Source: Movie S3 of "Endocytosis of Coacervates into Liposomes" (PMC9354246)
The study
The authors mix coacervates (liquid droplets formed by oppositely charged molecules) with liposomes (lipid-bilayer vesicles), vary the charge of each, and study how droplets and membranes interact. There are no living cells.

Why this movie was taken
It is a test of where droplets sit relative to the membrane. Spermine/polyU coacervates were mixed with positively charged liposomes (POPC with 10% cholesterol and 20% DOTAP), and 1 µL of 3 M NaCl was added to the sample. Confocal fluorescence, one panel. Judging from the frames, green is the lipid membrane (fluorescently labelled DOPE) and red is the coacervates; the text does not state the colours. 199 frames; the printed clock runs from 00:00 to 11:23, probably minutes:seconds, or about 3.4 s per frame if evenly spaced. The exact moment of salt addition is not stated. Scale bar 10 µm.

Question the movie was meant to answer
How do coacervates at different positions relative to the liposome membrane respond to added salt, and what does this say about whether they are enclosed?

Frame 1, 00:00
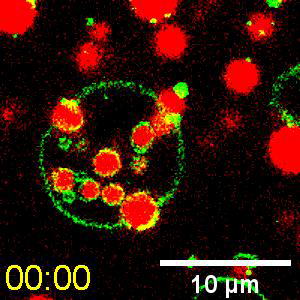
The system is a synthetic analogue of engulfment, driven by charge and wetting rather than by proteins. Spermine, a polycation, and polyU, an RNA polyanion, condense into liquid coacervates held together by electrostatic attraction and the entropy gained on releasing counterions. DOTAP makes the POPC/cholesterol bilayer cationic, so it probably adheres to polyU-rich, negatively charged droplet surfaces; if adhesion outweighs the cost of bending and stretching, membrane can wrap a droplet and carry it inward.

At this moment the droplets are intact and occupy different positions around a liposome about 11 µm across. Those outside are mostly bare, with only lipid specks attached. Several larger ones interrupt the liposome's outline, consistent with partial wrapping. Smaller ones, roughly 1.5–2 µm across, lie within the outline and carry labelled-lipid rims, suggesting that they were taken up in membrane rather than merely trapped in the lumen. One optical section cannot exclude an open neck above or below the plane.

Salt tests this. Na⁺ and Cl⁻ screen the spermine–polyU attraction but cross intact bilayers slowly, so exposed droplets should dissolve while sealed ones persist; necked ones should dissolve too. No dissolution is evident yet, so this looks like a pre-salt state, or one before salt has reached this field.

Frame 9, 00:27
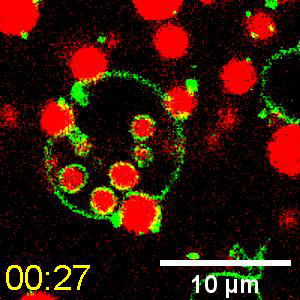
The droplets are still wetting and rearranging, with no visible dissolution: both the exposed and the rimmed coacervates persist. Screening at this field is therefore absent or too weak to break spermine–polyU binding, although the coacervate signal is at the display ceiling, so mild dilution would be hidden.

A droplet outside the liposome has come into the section and docked on its upper membrane within seconds, and lipid now lines the contact. This fits DOTAP-driven adhesion, although drift into focus contributes. The large droplet at the liposome's lower edge now shows membrane across its inner face and lipid clumps flanking the contact, while its outer face is patchily covered. It is therefore probably partly wrapped and still open to the outside. The upper-left droplet now protrudes further outward, also with membrane on its inner side.

The rimmed droplets in the lumen move about freely, as expected of detached bodies. One of the lower three disappears from the section by about 00:13; it may have left the plane or fused with a neighbour, so this is not evidence of dissolution. The one near the left wall appears wider, about 2 µm instead of 1.5 µm, with a slightly weaker core; it may be swelling or lie closer to the focal plane.

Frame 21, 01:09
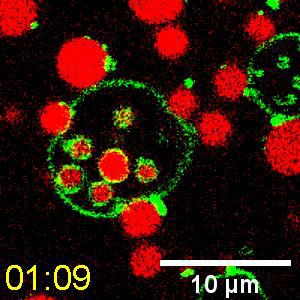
The exposed coacervates begin to weaken, and they do so unevenly. Droplets on the side facing the neighbouring liposome turn weaker and grainier first, while those on the opposite side and along the upper and lower membrane hold longer. This lag, at roughly unchanged diameter, suggests salt spreading across the field and starting to loosen spermine–polyU binding.

The droplet docked on the upper membrane grows abruptly from about 2.8 to 4.0 µm between 00:27 and 00:31 and stays that size, docked. It probably fused with a droplet above or below the plane, though no partner is resolved.

The lipid-coated droplets in the lumen crowd together around 00:41, and the brightest touches a neighbour at 01:02 and has parted from it by 01:09 without merging. Bare coacervates usually coalesce on contact, so the coat may act as a barrier. One contact is ambiguous: two strong droplets touch at 00:48, only one remains at 00:51, and it widens from about 2.0 to 2.3 µm by 00:58. Fusion or loss of one from the section would both fit. Some smaller rimmed droplets also dim, so selective dissolution is not shown.

The right-hand docked droplet has lost much of its lipid lining, suggesting weaker wrapping or a different section; the lower-edge droplet stays flanked by lipid and open outward.

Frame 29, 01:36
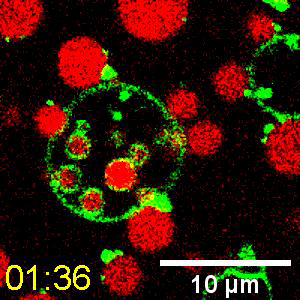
The exposed coacervates are still liquid: above the liposome, two bare droplets meet at 01:22 as one elongated body and round up into a single larger droplet by 01:26, as surface tension drives their polyU–spermine phases together. In contrast, the lipid-coated droplets in the lumen press against the brightest one and one another, yet stay separate with their rims intact. This strengthens the idea that the coat blocks coalescence.

The large upper-left droplet is now weaker and grainier too, so dimming has spread to an exposed droplet that had stayed bright, while the brightest enclosed one holds its signal. That fits salt weakening ion pairing outside first, but other enclosed droplets are dim and no exposed one has dissolved.

The lower-edge and smaller left droplets sit further outside, with membrane across their inner faces, suggesting less wrapping. The liposome is slightly narrower, possibly because hypertonic salt draws out water, though a different section could do this.

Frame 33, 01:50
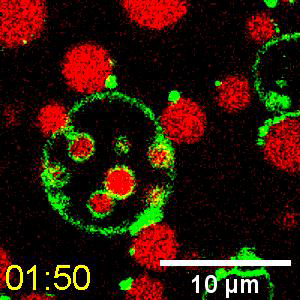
The exposed coacervates keep coalescing while the lipid-coated ones do not. The two bare droplets docked to the right of the liposome are separate at 01:46 and a single rounded body by 01:50. Their diameters, about 2.5 and 2.7 µm, become about 3.4 µm, close to what conserved volume predicts, so this is fusion rather than one droplet dissolving. Relaxation within one frame interval shows that spermine–polyU is still fluid enough for surface tension to reshape it in seconds.

In the lumen, one rimmed droplet touches the brightest at 01:46 and then moves to the liposome wall; another is pressed against it at 01:50. Neither merges, further supporting the coat as a barrier.

The lipid clump beside the lower-edge droplet now spreads as a thick band between it and the lumen, so this droplet is adhering outside, not enclosed. Exposed droplets remain grainy but undissolved. The liposome is narrower yet slightly taller, which weakens my earlier suggestion of osmotic shrinkage.

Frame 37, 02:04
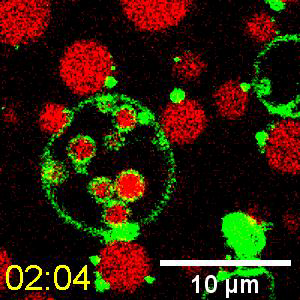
The exposed coacervates are still fusing. The lower-edge droplet takes in the bare droplet beneath it between 01:50 and 01:53, growing from about 3.4 to 4 µm, roughly what conserved volume predicts. The lipid specks remain on the merged surface, so sparse lipid does not block coalescence as a continuous coat seems to.

The merged droplet then slides along the liposome's lower edge, taking its thick lipid band with it. This suggests that the contact can move along a fluid bilayer without separating. A coated droplet in the lumen stays against the band's inner face as it shifts, so it is probably tethered there, perhaps by lipid or an unresolved neck. My earlier description of the rimmed droplets as freely detached is therefore too broad. The coated droplet also presses against its neighbours without merging.

Other coated droplets leave or enter the section, as does a bare one above, which looks like movement through the focal plane. Nothing clearly dissolves, so salt has not yet separated open from sealed droplets.

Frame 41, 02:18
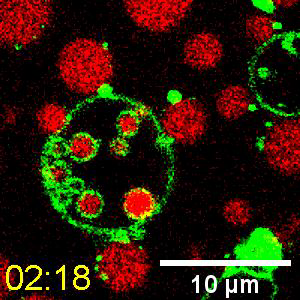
The coated droplets in the lumen now come apart as readily as they came together. The brightest one leaves its two neighbours between 02:07 and 02:11 and settles against the liposome wall by 02:18, with its size, rim and strong signal unchanged. Prolonged contact without merging further supports the coat as a barrier. The droplet I called tethered to the lower lipid band also separates from it by 02:11, then leaves the section, so any link was weak or transient, and that inference should be softened.

The lumen also holds small vesicles with labelled rims but little or no coacervate signal, now clustered along the left wall. Similar empty rims were already in the lumen at 00:20 and 00:37, before the exposed droplets had clearly weakened, so they need not result from salt. Membrane taken in without a droplet, or off-centre sections, would explain them better than emptied coats, and no filled droplet is seen emptying.

The lower band thins to patches while its droplet stays docked outside. Exposed droplets are grainier and weaker but intact, so salt has still not separated open from sealed droplets.

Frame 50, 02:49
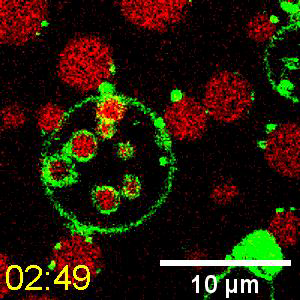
The exposed coacervates remain a fluid, fusing phase. Two bare droplets to the upper right of the liposome are separate at 02:45 and one rounded body about 3.8 µm across by 02:49, roughly what conserved volume predicts. The lower-edge droplet slides further along the outside of the membrane and its lipid patch travels with it, again suggesting a mobile adhesive contact. The exposed droplets look slightly weaker, but none has dissolved.

In the lumen, two coated droplets touch at 02:38 without merging, so the coat still appears to block fusion. The brightest enclosed droplet is gone from the section by 02:24. It probably moved out of plane, though a single slice cannot rule out loss. Other coated droplets appear, brighten and dim over a few frames, and the lumenal lipid-only vesicles also come and go, as expected of bodies crossing the focal plane. Brightness in one section is therefore poor evidence of salt's effect on enclosed droplets, and my earlier comparison based on dimming should carry little weight.

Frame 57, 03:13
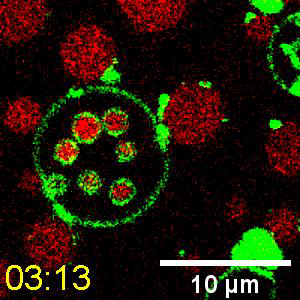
The exposed coacervates coarsen by fusion again, and the liposome's boundary separates them from the coated droplets inside. To the right of the liposome, the docked droplet and its outer neighbour merge between 03:09 and 03:13. Diameters of about 3.3 and 3.8 µm become roughly 4.7 µm, close to volume conservation. On the left, two small exposed droplets are replaced by one larger droplet between 02:52 and 02:55, probably also by fusion. Neither event indicates dissolution, but exposed droplets on every side are fainter than at 02:49.

A strongly fluorescent coated droplet beneath the upper lipid clump moves into the lumen from 02:55 to 03:06, then rests beside two coated neighbours without merging. Once fully in section it is about 2.1 µm across, as large as the brightest droplet missing since 02:24, but clearly less filled, so it is probably a different one. Recent uptake is possible, but no neck is resolved. The membrane now runs continuously past the upper and lower exposed droplets, placing both outside. Enclosed signals still flicker and exposed droplets persist, so salt has not yet separated the populations.

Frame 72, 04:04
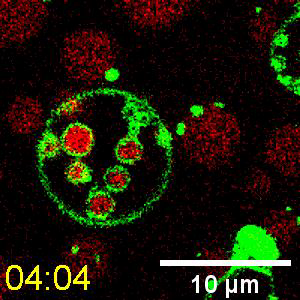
The exposed coacervates are now weakening and letting go of the membrane, as expected if salt is screening both spermine–polyU pairing and polyU–DOTAP adhesion. The right-hand droplet, docked at 03:13, has a clear gap from the liposome by 03:47. Lipid stays behind on the wall while rounded lipid clumps leave with the droplet, so the contact split. The lower-edge droplet also moves away.

Exposed droplets on every side lose roughly a quarter to a third of their signal at roughly unchanged diameter, suggesting a more dilute coacervate phase rather than shrinkage. The strongest enclosed droplet in the section holds its signal and sharp rim; its weaker coated neighbours lose about a tenth to a fifth. Such unequal losses make focus drift or uniform bleaching a poorer explanation and give the first credible separation of the populations, though no exposed droplet has dissolved and the weaker coats may not exclude salt completely.

In the lumen, coated droplets line up around 03:30 and disperse without merging. A lipid network now joins one to the upper wall, but its coacervate signal persists, so this link is probably not an open neck.

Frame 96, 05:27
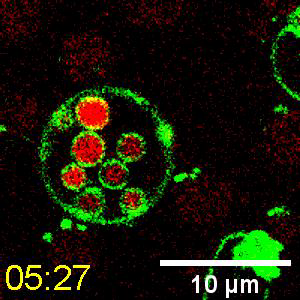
The exposed coacervates are now close to dissolving, while the membrane-enclosed ones survive in the same section. Droplets around the liposome fade towards background at roughly unchanged diameter. The right-hand one remains a faint body about 4 µm across, marked by lipid specks. This fits salt screening spermine–polyU pairing so the dense phase takes up water and loses contrast with its surroundings, rather than shrinking from its surface.

Inside, two droplets about 2.5 µm across keep a strong signal and complete lipid rims, and stay close, often touching, from 04:18 without merging. The upper one is at the display ceiling, like the brightest droplet lost at 02:24, and the lower one is somewhat weaker. A smaller strong droplet beside them is also steady. Bleaching or defocus would hardly spare all three, so their coats and the outer membrane probably hold salt back.

The weaker enclosed droplets behave differently. One in the lower lumen has widened from about 1.8 to 2.2 µm since 04:00 while its core dims, and its neighbour shows a smaller change in the same direction. They may be taking up water inside closed coats as a little salt reaches them. The droplet joined to the upper lipid network is free by 04:18 and keeps its core, further weakening the open-neck idea.

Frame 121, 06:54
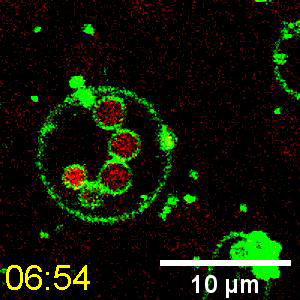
The exposed coacervates have now all but dissolved, while the membrane-enclosed ones persist. The faint bodies above and to the right of the liposome lose their outlines from about 06:26, leaving near-background signal. They fade without clearly shrinking, as expected if screened spermine and polyU disperse throughout the droplet. The lipid specks they carried remain as loose aggregates, since salt breaks ion pairing but not hydrophobic bilayer assembly.

Inside, several droplets keep round, filled cores and lipid rims, touching without merging. The weak ones continue to swell: the lower one reaches about 2.4 µm as its core loses about a fifth of its signal, and its upper neighbour reaches about 2.2 µm with a similar loss. Volume rises roughly as concentration falls, as expected if water enters and polyU stays in. A small strong droplet near the left wall shows no such change, so bleaching does not explain it.

The brightest droplet slides down the left wall until only a partial profile remains at 06:12, and another strong profile appears at the right wall at 06:26, so movement out of plane is likelier than dissolution.

A lipid rod lies in the lumen at 06:26–06:40 and hangs from the upper wall at 06:43; it may be a tubule or a collapsed sheet seen edge-on. The outer membrane stays continuous.

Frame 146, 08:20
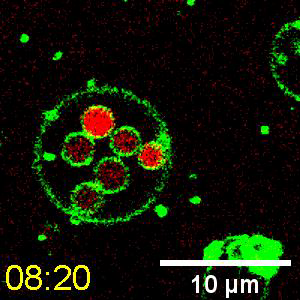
The exposed coacervates have finished dissolving: the patchy spermine–polyU haze still around the liposome at 06:54 has faded into an even background, leaving only lipid specks. Inside the intact outer membrane, coated droplets persist without fusing. A strongly fluorescent one about 2.5 µm across enters the section at the upper wall by 07:49, then stays bright and rimmed while touching its neighbours. Another bright droplet is beside the right wall at 08:20. Their presence supports the view that strong droplets lost earlier had moved out of plane.

The weak droplets now diverge. The lower central one goes on swelling, to about 2.5 µm, and loses roughly a third of its core signal; the one above and to its left changes less, but in the same direction. The right-hand one has stopped changing, at about 2.1 µm. Since they lie in the same section, bleaching cannot account for the difference, and unequal leakiness of their coats to salt and water is likelier. A filled core is not proof of a condensed phase: a sealed coat could hold dissolved polyU as evenly as an intact droplet. The enclosed material is clearly retained, but in the swelling bodies it may no longer be condensed.

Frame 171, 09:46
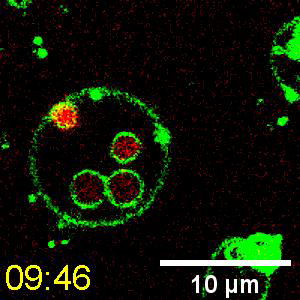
The membrane-enclosed population still holds its spermine–polyU against salt, while no coacervate returns outside. The enclosed bodies meet and separate without fusing, and the outer membrane stays continuous, so the barrier reading stands.

Both bright droplets move along the liposome wall: one slides round the lower right and is a faint partial profile by 09:05, the other shifts to the upper left by 08:47 and leaves the section. A bright coated body is back at that wall by 09:46, probably the same one. Its blurred profile overlaps the outer membrane, suggesting an off-centre section; complete enclosure is not resolved here.

The two large weak bodies low in the lumen keep swelling, from about 2.5 and 2.3 µm to about 2.7 µm each, and both lose about a quarter of their core signal. The smaller right-hand droplet, in the same section throughout, stays near 2.1 µm with a steady core. Lower initial loading alone would not make a body widen and fade together, so the large ones probably hold swollen or dissolved coacervate behind coats that pass water and perhaps salt but keep polyU in.

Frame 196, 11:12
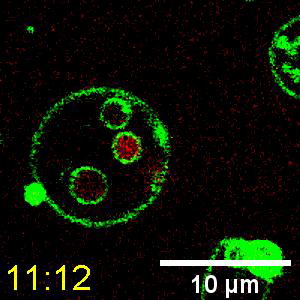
The enclosed coacervates are still retained while the outside stays dissolved, and one now shows its full profile. At 10:45 a strongly fluorescent, lipid-edged droplet about 2.6 µm across lies just beneath a continuous outer membrane. This supports enclosure for the strong population, which was unresolved at 09:46, although this droplet's identity cannot be traced. Strong partial profiles at the wall come and go within seconds, consistent with movement through the focal plane.

Three weak bodies form a touching chain at 10:27 and later separate without fusing. One of the two largest leaves the section at the wall by 10:52. Swelling has almost levelled off: these two reach about 2.7 µm with little further loss of core signal, and the smaller right-hand droplet keeps both its size and its much stronger core. The fill levels now differ stably, perhaps because water entry into the large coats is near balance.

The lumen looks at least as dark as the surroundings, where dissolved polyU probably gives the faint haze. The outer membrane therefore seems to exclude polyU, and the coats show no obvious leakage into the lumen. Salt exclusion remains inferred from the survival of the strong droplets, and whether the weak cores are condensed or dissolved stays open.

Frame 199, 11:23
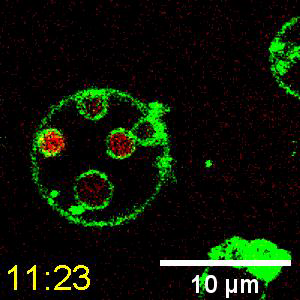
The system ends with its two populations fully separated: exposed spermine–polyU has dissolved, while material inside the liposome is retained. A strongly fluorescent droplet about 2 µm across appears at the upper-left wall at 11:16 and moves down along it to the left side by 11:23, staying bright. Meanwhile the steady right-hand droplet, about 2 µm across, keeps its core and touches a weak, coated neighbour at the right wall without merging.

The strong droplet's lipid is clear toward the wall but sparse toward the lumen, so I cannot confirm a sealed coat on it. The continuous outer membrane may be enough to protect it from salt.

Taken together, survival tracks position: droplets inside the membrane persist or swell with their polyU held in, whereas those docked or partly wrapped outside dissolve, as expected if the former are truly enclosed. Two limits remain. The liposome is round and about 10.4 µm wide, only slightly less than at the start; part of that could be a different section, so osmotic shrinkage gives no firm independent support for salt exclusion. And the largest weak body, now about 2.8 µm and faint, probably holds diluted or dissolved coacervate, so retention there is not the same as survival of the condensed phase.

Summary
Spermine and polyU form liquid coacervates through ion pairing, and droplets probably adhere to the cationic DOTAP membrane through polyU. At 00:00, droplets occupied three positions: free outside, set into the liposome's outline, and lipid-coated in the lumen. Exposed droplets weakened from about 00:30, first on the side facing the neighbouring liposome, yet still fused within seconds (01:26, 01:50, 02:49, 03:13). Coated droplets touched repeatedly without a clear merger; one contact at 00:48–00:51 is ambiguous. By 01:50–03:13 the droplets on the outline lay outside a continuous membrane, and by 03:47 the right-hand one had detached. Exposed droplets were nearly gone at 05:27, all but dissolved at 06:54 and absent by 08:20, leaving lipid specks. They faded without shrinking, as expected if salt screened ion pairing throughout each droplet. Lumenal bodies retained coacervate signal to 11:23: strong ones stayed strong whenever in section, while several weak ones swelled and dimmed. The outer membrane stayed continuous, narrowing only slightly, from about 11 to 10.4 µm.

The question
Response to salt tracks position. Exposed droplets, including those docked on or set into the membrane early, dissolve; material inside the liposome is retained. Frames 03:13, 06:54 and 11:23 show this clearly, with 00:00 and 01:50 as the starting states. Retention is strong evidence of enclosure, because an open neck would admit salt and release polyU. Bleaching is a poor explanation: a small strong enclosed droplet stays steady from about 03:00 to 07:18 while exposed ones vanish, and field-wide coacervate signal does not fade steadily in two companion engulfment recordings. The movie answers the mechanism only partly. The strong cores probably remain condensed because membrane excludes salt, but the swelling ones are probably diluted or dissolved polyU held by a sealed coat. Salt arrival is not marked, single sections miss necks, and no uptake event was resolved.

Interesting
First, some enclosed bodies swell while keeping their contents. One followed from about 03:00 to 10:45 widens from 1.7 to 2.7 µm, almost fourfold in volume, as its core signal falls about fourfold. A second widens to a similar size, whereas the right-hand one stops at about 2.1 µm and keeps its signal. Coats that pass salt and water but not polyU would do this, and unequal initial loading would not. Confidence is moderate to high for swelling, moderate for the cause, because sectioning affects single profiles. FRAP of the cores, with z-stacks, would distinguish condensed from dissolved contents.

Second, membrane seems to let go before droplets dissolve: outline droplets become tangential by 01:50–03:13, and one detaches by 03:47. Salt may break polyU–DOTAP adhesion first, reversing partial wrapping. In glycinin condensates, by contrast, more NaCl strengthens wetting (PMC10203268), so the effect depends on which charges hold droplet and membrane together. Confidence is moderate; focus drift contributes. A slow salt ramp with a no-salt control would test it.

Third, exposed droplets fade in sequence across the field between about 00:30 and 02:00, then reach similar low levels by 04:00–05:30. A salt front arriving from the side of the neighbouring liposome would explain this. Confidence is moderate, since depth and droplet size also differ. A fluorescent tracer added with the salt would time its arrival.

